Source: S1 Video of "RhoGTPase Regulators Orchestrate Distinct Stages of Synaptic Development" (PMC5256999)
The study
The authors culture primary hippocampal neurons from E19 rat embryos and alter small RhoGTPases or their regulators, by shRNA knockdown or light-activated Rac1, to ask how they affect the shape and number of post-synaptic spines and their filopodia-like precursors on dendrites.

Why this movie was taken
To watch one living neuron before and after acute Rac1 activation. The neuron, 14 days in vitro, carries a genetically encoded photoactivatable Rac. At t = 0 s a marked region was exposed to 458 nm light (slow continuous scan, about 49 s). Confocal time-lapse of GFP; the printed clock runs from -120 s to 300 s over 71 frames. Each frame overlays two images: magenta is a fixed reference, the neuron's shape at the time of photoactivation; green is the GFP image at the time shown. White means both overlap; green alone is signal absent from the reference; magenta alone is signal present only in the reference. Single panel. Scale bar 5 µm.

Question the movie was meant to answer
Does the neuron's outline, including small protrusions along the dendrite, change after local Rac activation compared with before, and if so, when and where?

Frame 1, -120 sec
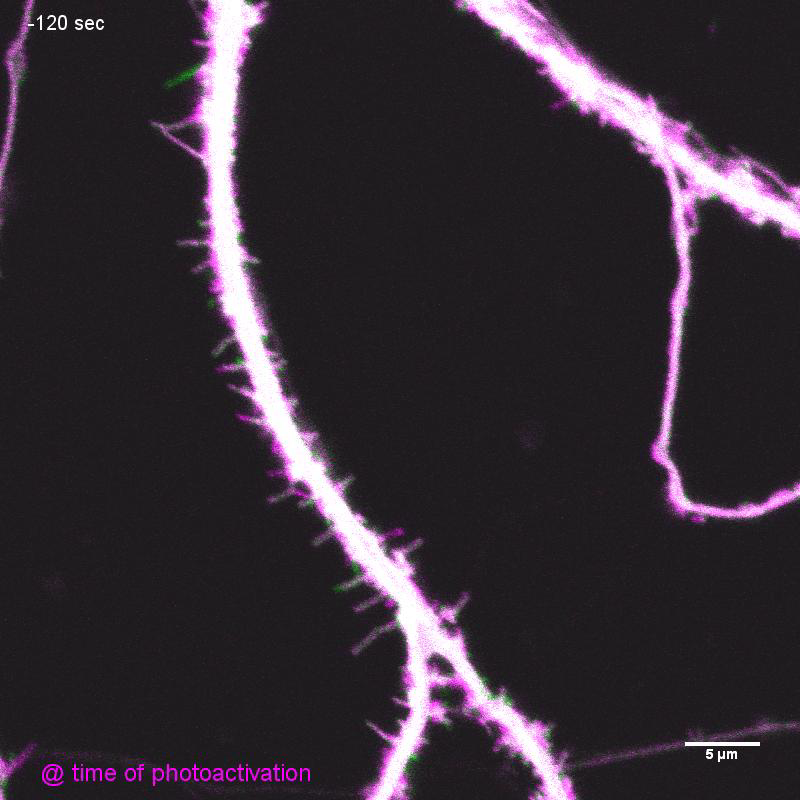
This is a stretch of a cultured hippocampal neuron at 14 days, when its dendrites are still exploring for axonal partners. A thick dendritic shaft, probably held in shape by microtubules, runs down to a fork and bears many thin protrusions about 1-3 µm long. Most look like filopodia, the presumed spine precursors, rather than mature spines with broad heads. In other work, actin polymerisation pushes such protrusions out, while disassembly and rearward flow draw them back. Rac1, when GTP-bound, acts through WAVE and Arp2/3 to build branched actin; it also signals through PAK. Branched actin can spread sheets and spine heads, but dendritic filopodia also contain Arp2/3 and need it to start (PMC9998662), so Rac could produce either. The experiment will switch on photoactivatable Rac with light and ask whether the membrane outline responds within minutes.

Two minutes before the light, the dendrite is at its baseline. Its shafts and most filopodia already match the later reference, so the arbor is stable, but its protrusions are not frozen. One filopodium on the upper dendrite and a tip near the fork extend where the reference has nothing, so they will withdraw or move before activation; a few others exist only in the reference and have yet to grow or shift there. The thin reference-only rim along the shafts may reflect brightness rather than growth. Any Rac effect must exceed this spontaneous turnover.

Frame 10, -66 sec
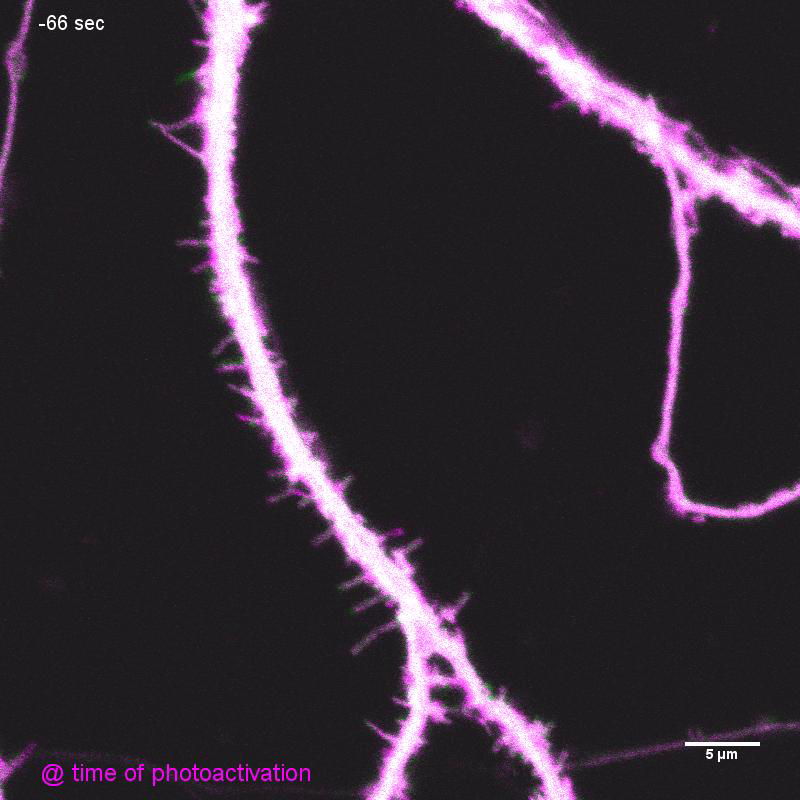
Still without the Rac stimulus, the dendrite keeps remodelling its filopodia one by one while its shafts and fork stay put. The filopodium on the upper dendrite that the reference lacks holds its length until about -96 s, then draws back by roughly 0.8 µm, with more than 1 µm of it still beyond the reference. Just above the fork, one filopodium pulls its tip slightly back toward its reference length, and the neighbour below it briefly reaches past its reference outline before largely returning.

Neighbours behaving differently suggests local control: in each protrusion, the balance between actin assembly at the tip and rearward flow or disassembly probably sets its length. Some protrusions seen only in the reference, including one on the far side of the dendrite above the fork, have still not appeared, so they must grow or shift into place within the next minute. GFP dims fairly evenly along the shafts, probably from bleaching or focus, so the stronger reference tint there is not shrinkage.

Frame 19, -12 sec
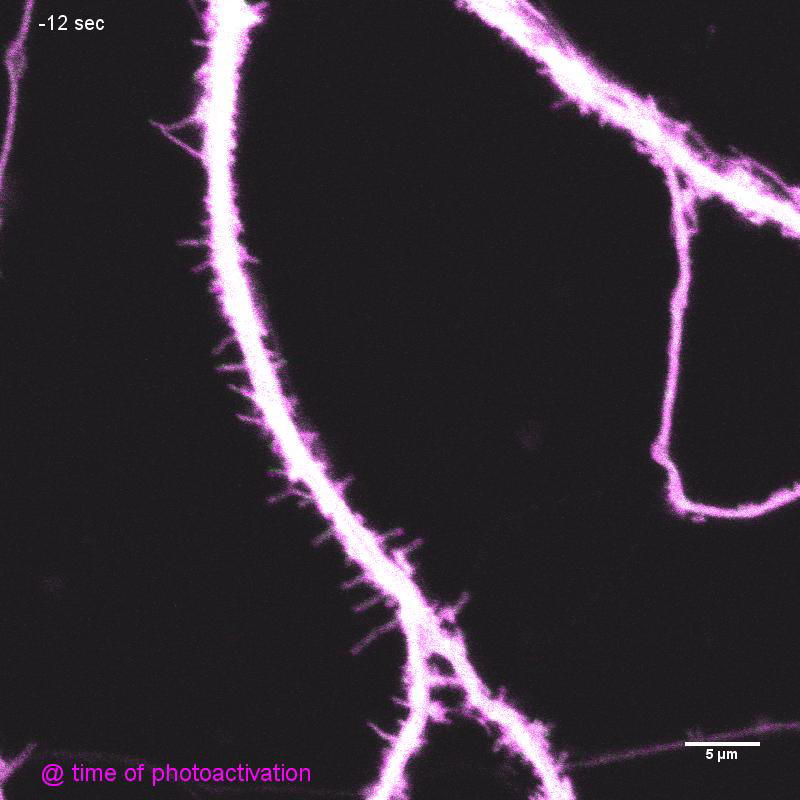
The dendrite finishes its baseline period still adjusting individual filopodia without reshaping its shafts or fork. On the upper dendrite, the withdrawing filopodium is almost fully drawn in by -12 s, having lost nearly 2 µm in about 84 s. Halfway down, one filopodium shifts slightly sideways into its reference position, and the next one but one below fills out its tip. The protrusion on the far side just above the fork, absent earlier, has now extended, so growth and withdrawal occur together in the same cell, probably through local differences in actin assembly and retraction.

The near-complete match is not the neuron becoming quiet: the reference lies only seconds ahead, so little time remains for shapes to differ. This pre-light turnover, roughly 1-1.5 µm per minute at scattered sites, is the yardstick for any Rac effect. GFP along the shafts has recovered its earlier brightness, so the dimming a minute ago came from focus rather than bleaching.

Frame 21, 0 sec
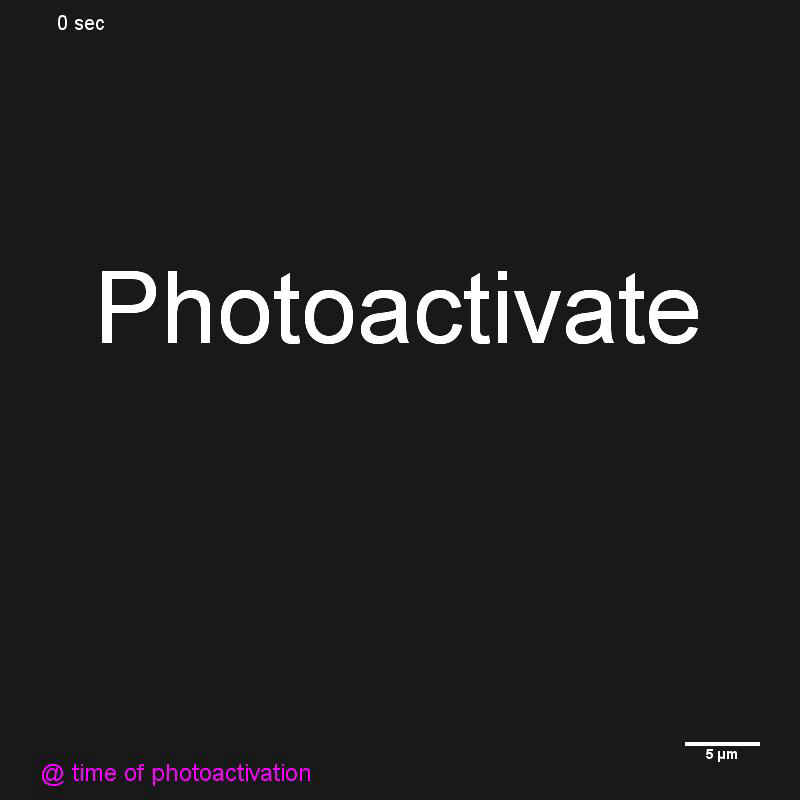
Light is now about to turn Rac on in one short piece of this dendrite. The marked circle, about 7-8 µm across, covers a stretch of the upper shaft just below the long looping filopodium. It holds mostly short, stubby protrusions, plus one longer filopodium at its lower edge. During the two-minute baseline this segment and about 4 µm of dendrite on either side made no lasting new protrusion, while the lower dendrite gained or shifted about four.

In the usual photoactivatable Rac design, a LOV2 domain blocks effector binding until light unfolds its helix. It switches within seconds and returns to the dark state in about a minute (PMC12658306). During a 49 s scan some of it probably diffuses beyond the circle.

By -6 s the dendrite matches the reference at every protrusion. That frame is probably the reference itself, so the match does not mean turnover stopped. The neuron is not shown at 0 s, so any immediate response is unseen. Filopodia outside the circle serve as a comparison, though GFP imaging light might weakly activate Rac everywhere; in hippocampal neurons, repeated two-photon imaging alone induced ectopic lamellipodia, probably by activating the same tool (PMC12658306).

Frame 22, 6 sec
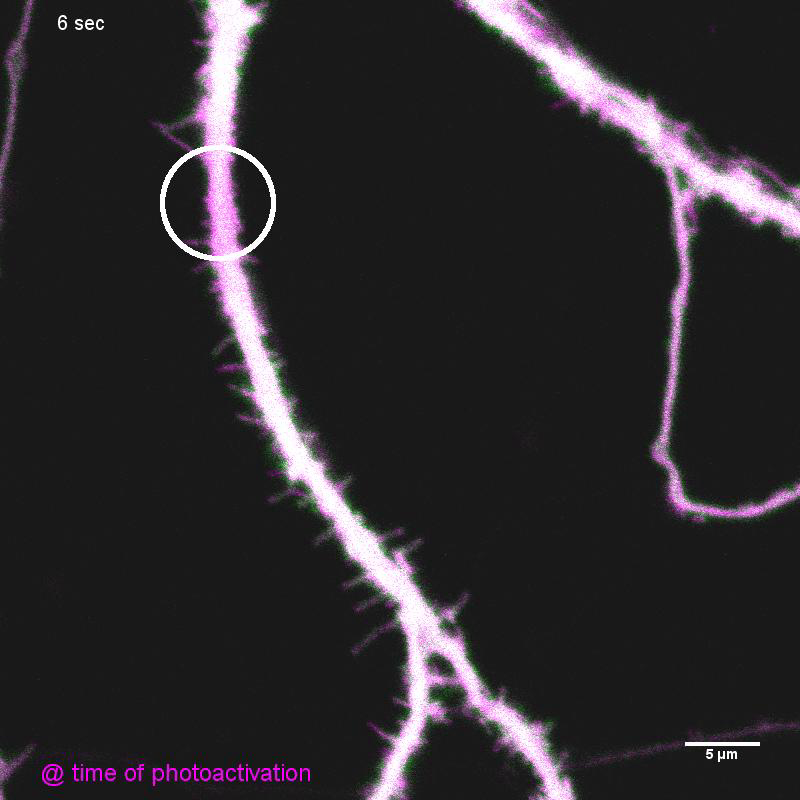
The dendrite has now received its Rac stimulus, but its lit segment has not yet pushed out a new sheet or protrusion. The shaft inside the circle has lost roughly a quarter of its GFP relative to the unlit shaft, probably because the 458 nm scan bleached it, so light evidently reached the target. The dimming fades gradually past both edges of the circle, as expected if GFP diffuses along the shaft; activated Rac could spread similarly. Bleaching makes reference-only signal here poor evidence of shrinkage.

Outside the circle, the long looping filopodium's tip and several filopodia farther down are mostly reference-only, but this frame is slightly blurred, so they may be dim rather than withdrawn. Faint unmatched GFP borders the shafts on both sides, even on the distant dendrite. That is not Rac-driven swelling: the reference is drawn dimmer from here on, and blur spreads the GFP edge. If the clock omits the 49 s scan, nearly a minute has passed since the reference, enough for baseline turnover to move some filopodia.

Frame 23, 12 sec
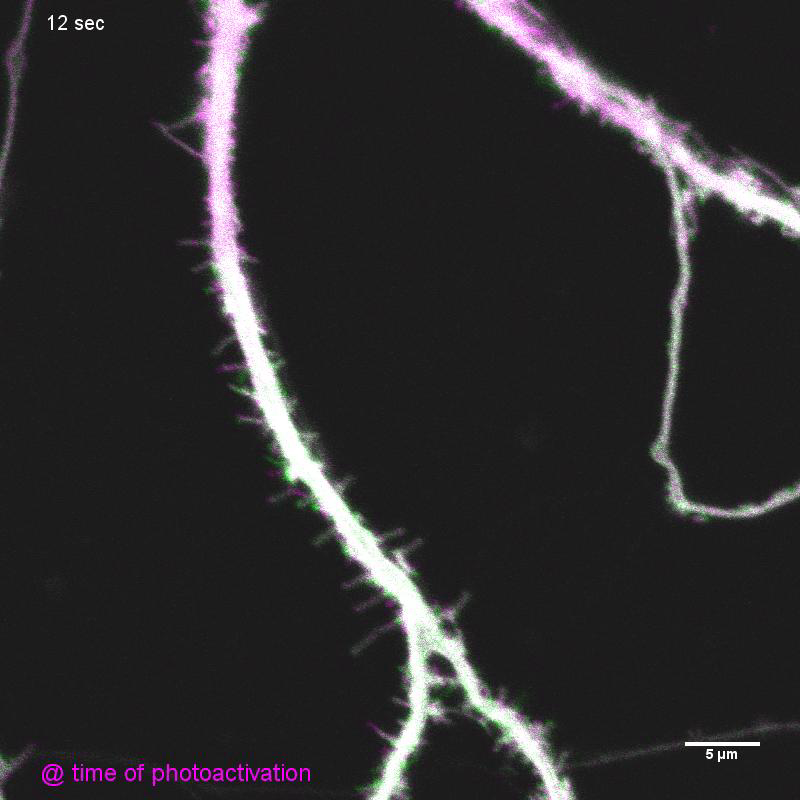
The lit segment still shows no clear outward response to Rac: no sheet or long new filopodium appears along its shaft. Whether its bleached GFP is recovering cannot be judged yet, because the whole upper part of the field is dim in this frame, the distant dendrite included, while the lower dendrite is at full brightness. A shared dimming of unconnected dendrites is an imaging change during the scan, not GFP or Rac spreading up the shaft.

The long looping filopodium and the one at the lower edge of the lit segment overlap their reference outlines, so their faintness at 6 s was blur rather than withdrawal. One filopodium farther down, about 6 µm below the lit segment, remains reference-only, so it has withdrawn or swung aside. Small unmatched GFP patches just below the lit segment and halfway to the fork are possible early protrusions, but they need to persist to count.

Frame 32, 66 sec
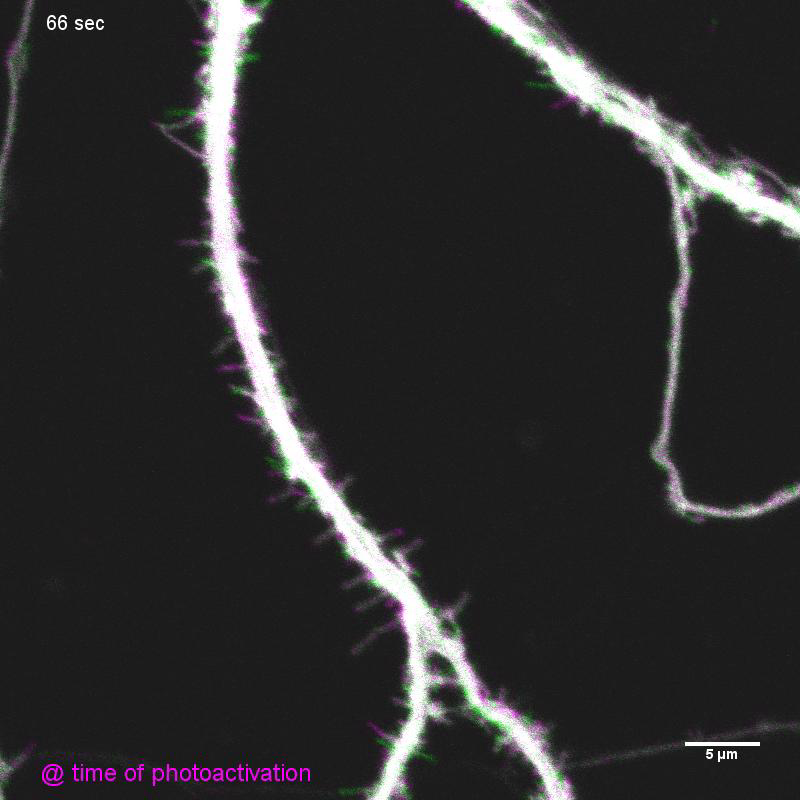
The dendrite now extends new filopodia, one of them close to the segment where Rac was activated. Beside the looping filopodium, about 4 µm above the lit segment, a new protrusion is a faint blur from 18-24 s and a clear process about 2 µm long by 54-66 s. At the lower edge of the lit segment a short protrusion thickens. No lasting protrusion had appeared in this neighbourhood during the baseline, so a local Rac response is possible.

It is not exclusive: a stub emerges from about 48 s some 8 µm up the same shaft, and thin processes also appear on the distant dendrite and on a branch beyond the fork. Spread of active Rac, weak activation by imaging light, or ordinary actin turnover could explain those. The lit shaft itself forms no sheet or spine-like head. The filopodium missing farther down has not returned to its outline, while the small protrusion halfway to the fork comes and goes.

GFP in the distant dendrite is back by 18 s. The lit shaft recovers more slowly, regaining about two thirds of its deficit by 60 s, consistent with bleaching followed by diffusion.

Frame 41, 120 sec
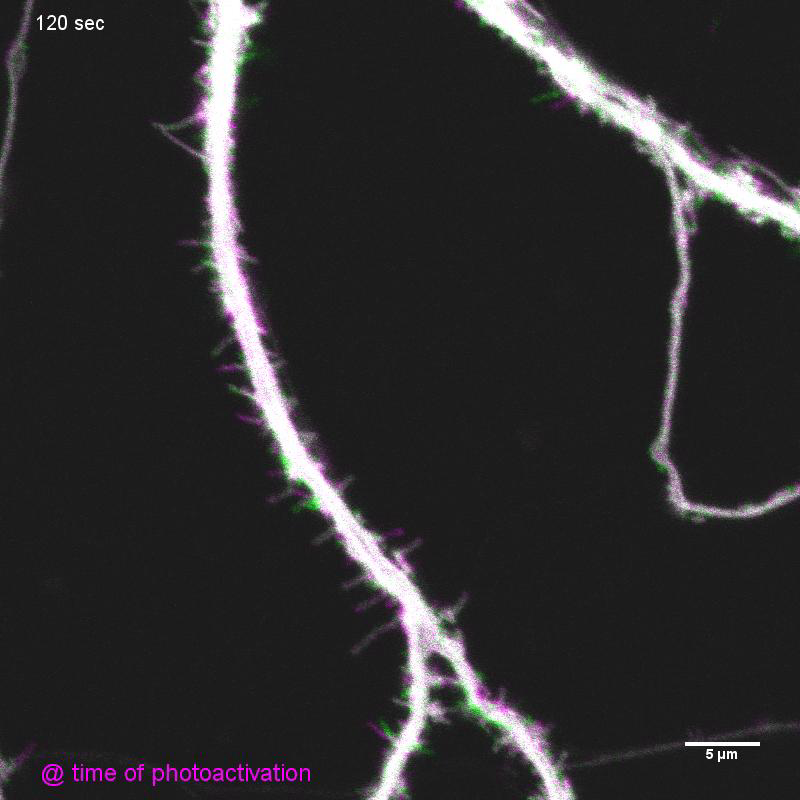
Two minutes after Rac activation, the dendrite is still replacing and repositioning individual filopodia, and the lit shaft forms no sheet or spine-like head. The new filopodium beside the looping one was short-lived: it folds against the loop's upper limb at about 72-84 s, separates briefly and is gone by 96 s. The short protrusion at the lit segment's lower edge persists, and the stub higher on the shaft lengthens to more than 1.5 µm.

On the distant dendrite, the new filopodium keeps its length but swings through a wide angle. On a branch below the fork, a filopodium that had shrunk to a nub by about 84 s regrows by 120 s.

About 20 µm from the lit segment, halfway to the fork, a short, finger-like protrusion with a broad base enlarges from about 84-96 s. A similar one stood there at -120 s and had faded before the light, so this site was active without the pulse. Thin protrusions just above it recede. The dendrite thus combines brief exploration, regrowth at old sites and a few longer-lasting extensions, with one early loss beside the lit segment.

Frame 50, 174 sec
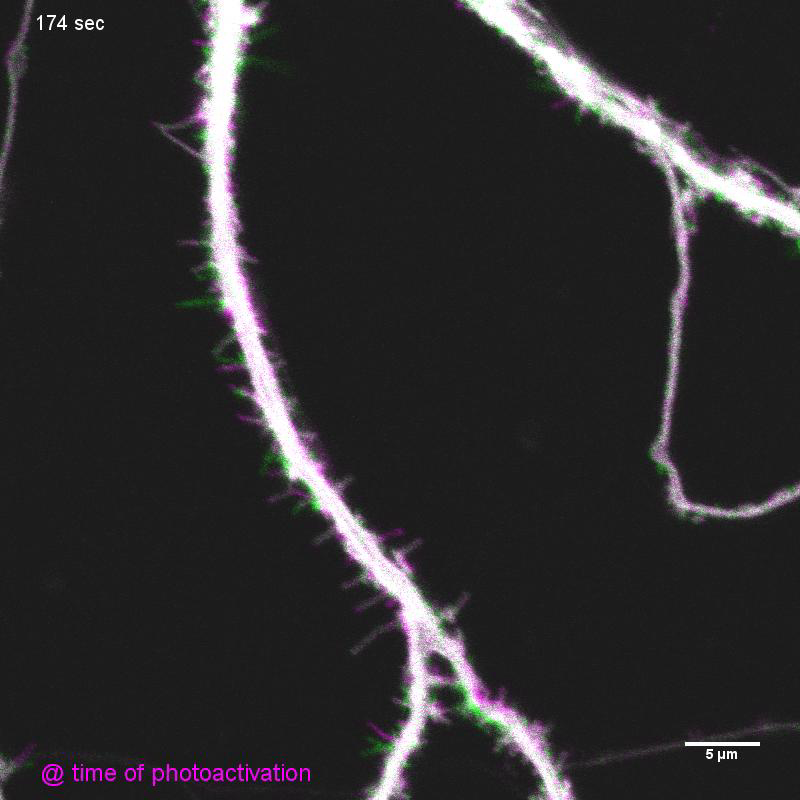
The dendrite now shows its largest new filopodium so far, just below the lit segment and reaching about 3 µm beyond the reference. It does not start from nothing: a broad, faint haze already spans nearly its full length at 132-138 s, weakens as the field dims at 144 s, then sharpens into a thin process by 168 s. A haze that narrows at almost constant length suggests a filopodium swinging down into the focal plane rather than growing out within seconds, so when it grew is unseen.

This stretch had no such protrusion in the focal plane before the light, so spread of active Rac from the lit segment could explain it. Yet the stub on the upper shaft, nearly 8 µm above the lit segment, has meanwhile lengthened into a similar process about 3 µm long by 156-168 s, so proximity is not required.

The lit shaft itself still forms no sheet or spine-like head. Halfway to the fork, short projections extend, perhaps as actin bundles form. On the distant dendrite, the new filopodium withdraws or leaves focus, while a short stub appears nearby. The overall dimming at 144 s reverses by 156 s, so it reflects imaging rather than shrinkage.

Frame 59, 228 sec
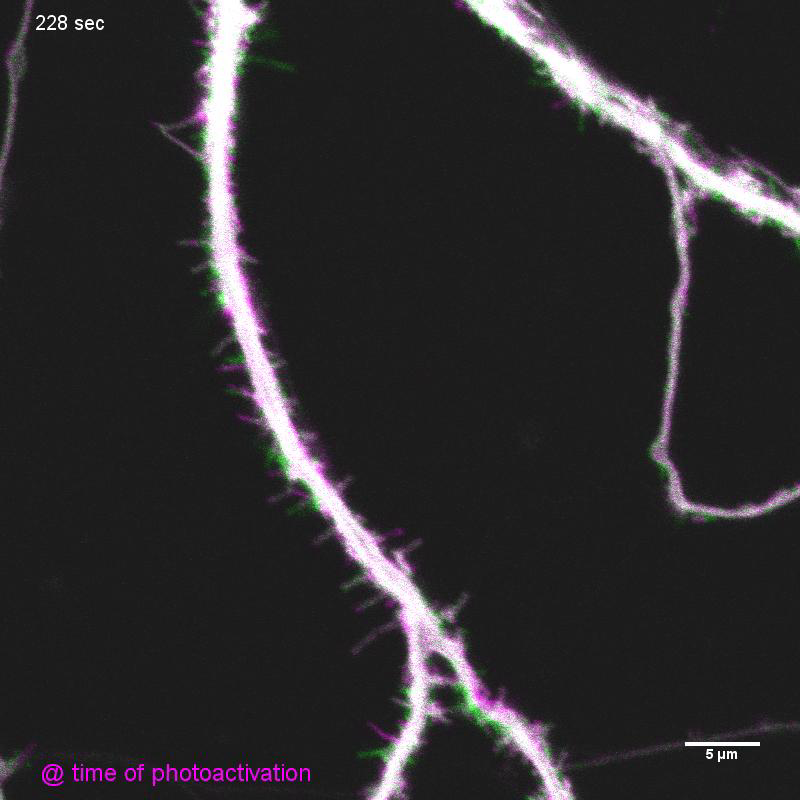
The dendrite takes back the long filopodium below the lit segment, about a minute and a half after its first haze. It keeps most of its length until about 192 s while its axis swings roughly 1 µm toward the lit segment, then crumples from 198-210 s, and by 216-228 s only a short stub remains. Sweeping followed by collapse suits an exploratory filopodium that found no stabilising contact, probably as actin disassembly and rearward flow overtook tip assembly, although tilting out of focus could hide part of it.

By contrast, the similarly long filopodium on the upper shaft, farther from the light, persists and becomes more distinct, so survival does not track proximity to the activated site. The lit shaft still keeps its outline. Halfway to the fork, the short finger remains while projections above it draw in, and on the distant dendrite the stub extends into a filopodium of over 1 µm.

Photoactivated Rac has probably largely reverted by now, but that does not rule out its downstream effects: in hippocampal spines, brief activation of the same tool left enlargement lasting 30 min (PMC12658306).

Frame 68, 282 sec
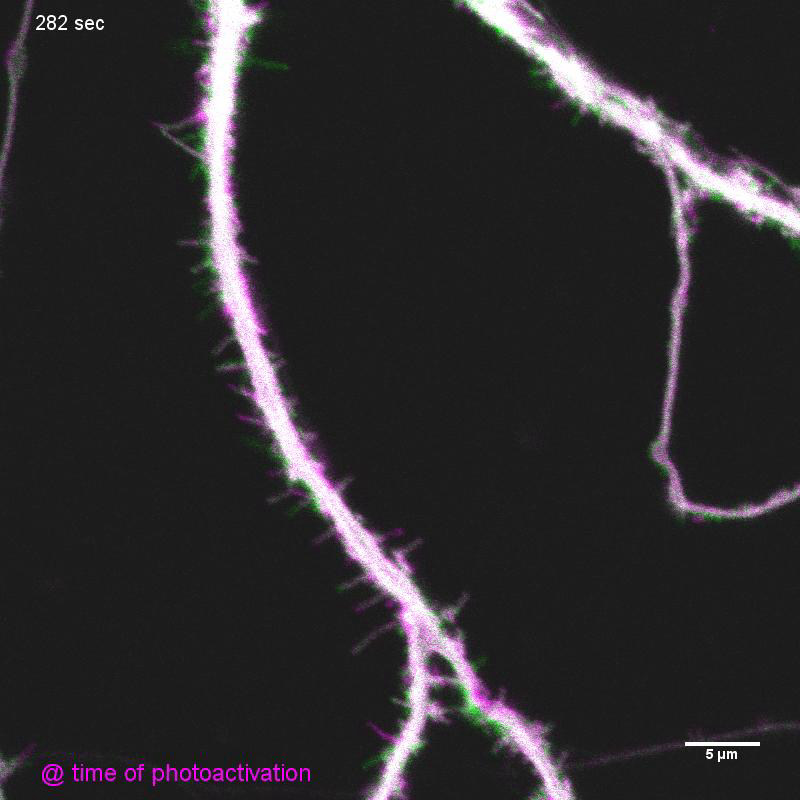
The dendrite is still adding protrusions at both edges of the lit segment nearly five minutes after the Rac pulse. At the upper edge, a short protrusion emerges beneath the looping filopodium from about 252 s and persists. Beyond the lower edge, a faint blur sharpens into a thin extension by about 258 s and then blurs again. Neither edge gained anything comparable during the baseline, so a lasting local effect is possible, but the events are few and late, and the long filopodium on the upper shaft also survives, outside the light.

About 6 µm below the lit segment, the filopodium missing from its outline since the pulse swings back into its reference position by about 264 s. A process beside it changed angle in the meantime, so its absence was probably movement rather than loss; it had also shifted sideways before the light.

Halfway to the fork, the short finger thins and fades, so any actin that enlarged it was probably not stabilised into a spine head. The lit shaft forms no sheet, and its one-sided edge mismatch suggests slight drift rather than widening.

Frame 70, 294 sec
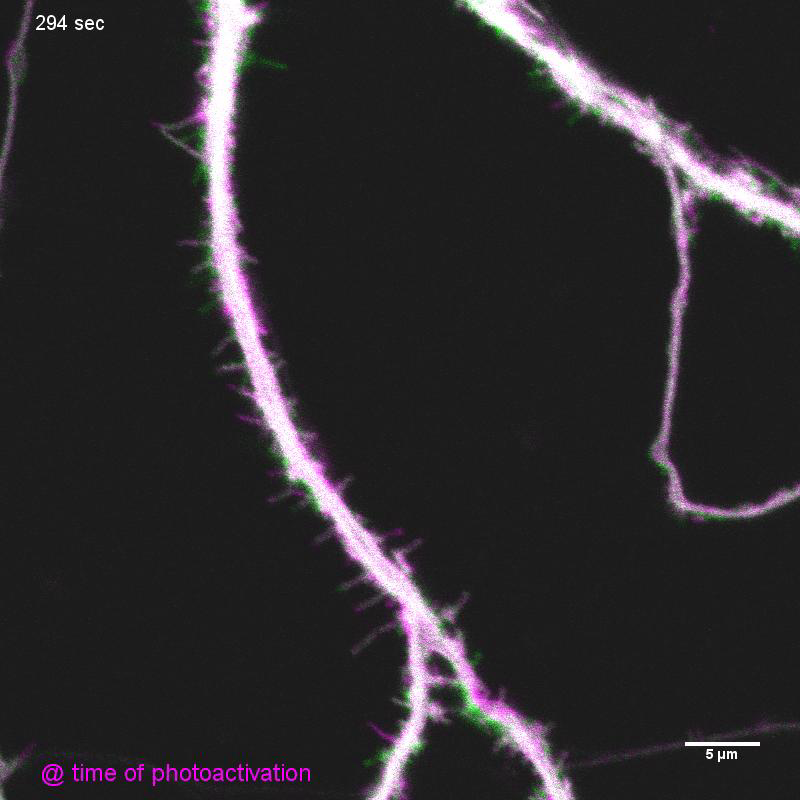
The dendrite ends close to its reference outline, with a few new protrusions still standing. Halfway to the fork, the finger fades over 12 s until little but a low bulge is clear at the shaft edge, so that growth was probably never stabilised by lasting actin or an axonal contact. A short extension just below it also draws in. Meanwhile the long filopodium on the upper shaft persists well outside the light, and the short protrusion under the looping filopodium shortens.

The lit shaft still has no sheet or spine-like head. Scattered filopodia turn over before and after the pulse, but at the lit segment and about 4 µm either side lasting new protrusions appeared only after it, at several sites, while the lower dendrite gained no more than during the baseline. That hints at a local effect, although a handful of events could cluster by chance and GFP does not report Rac activity. On one branch below the fork, a steady two-sided mismatch suggests a small sideways bend rather than growth; the branch was already moving that way before the light.

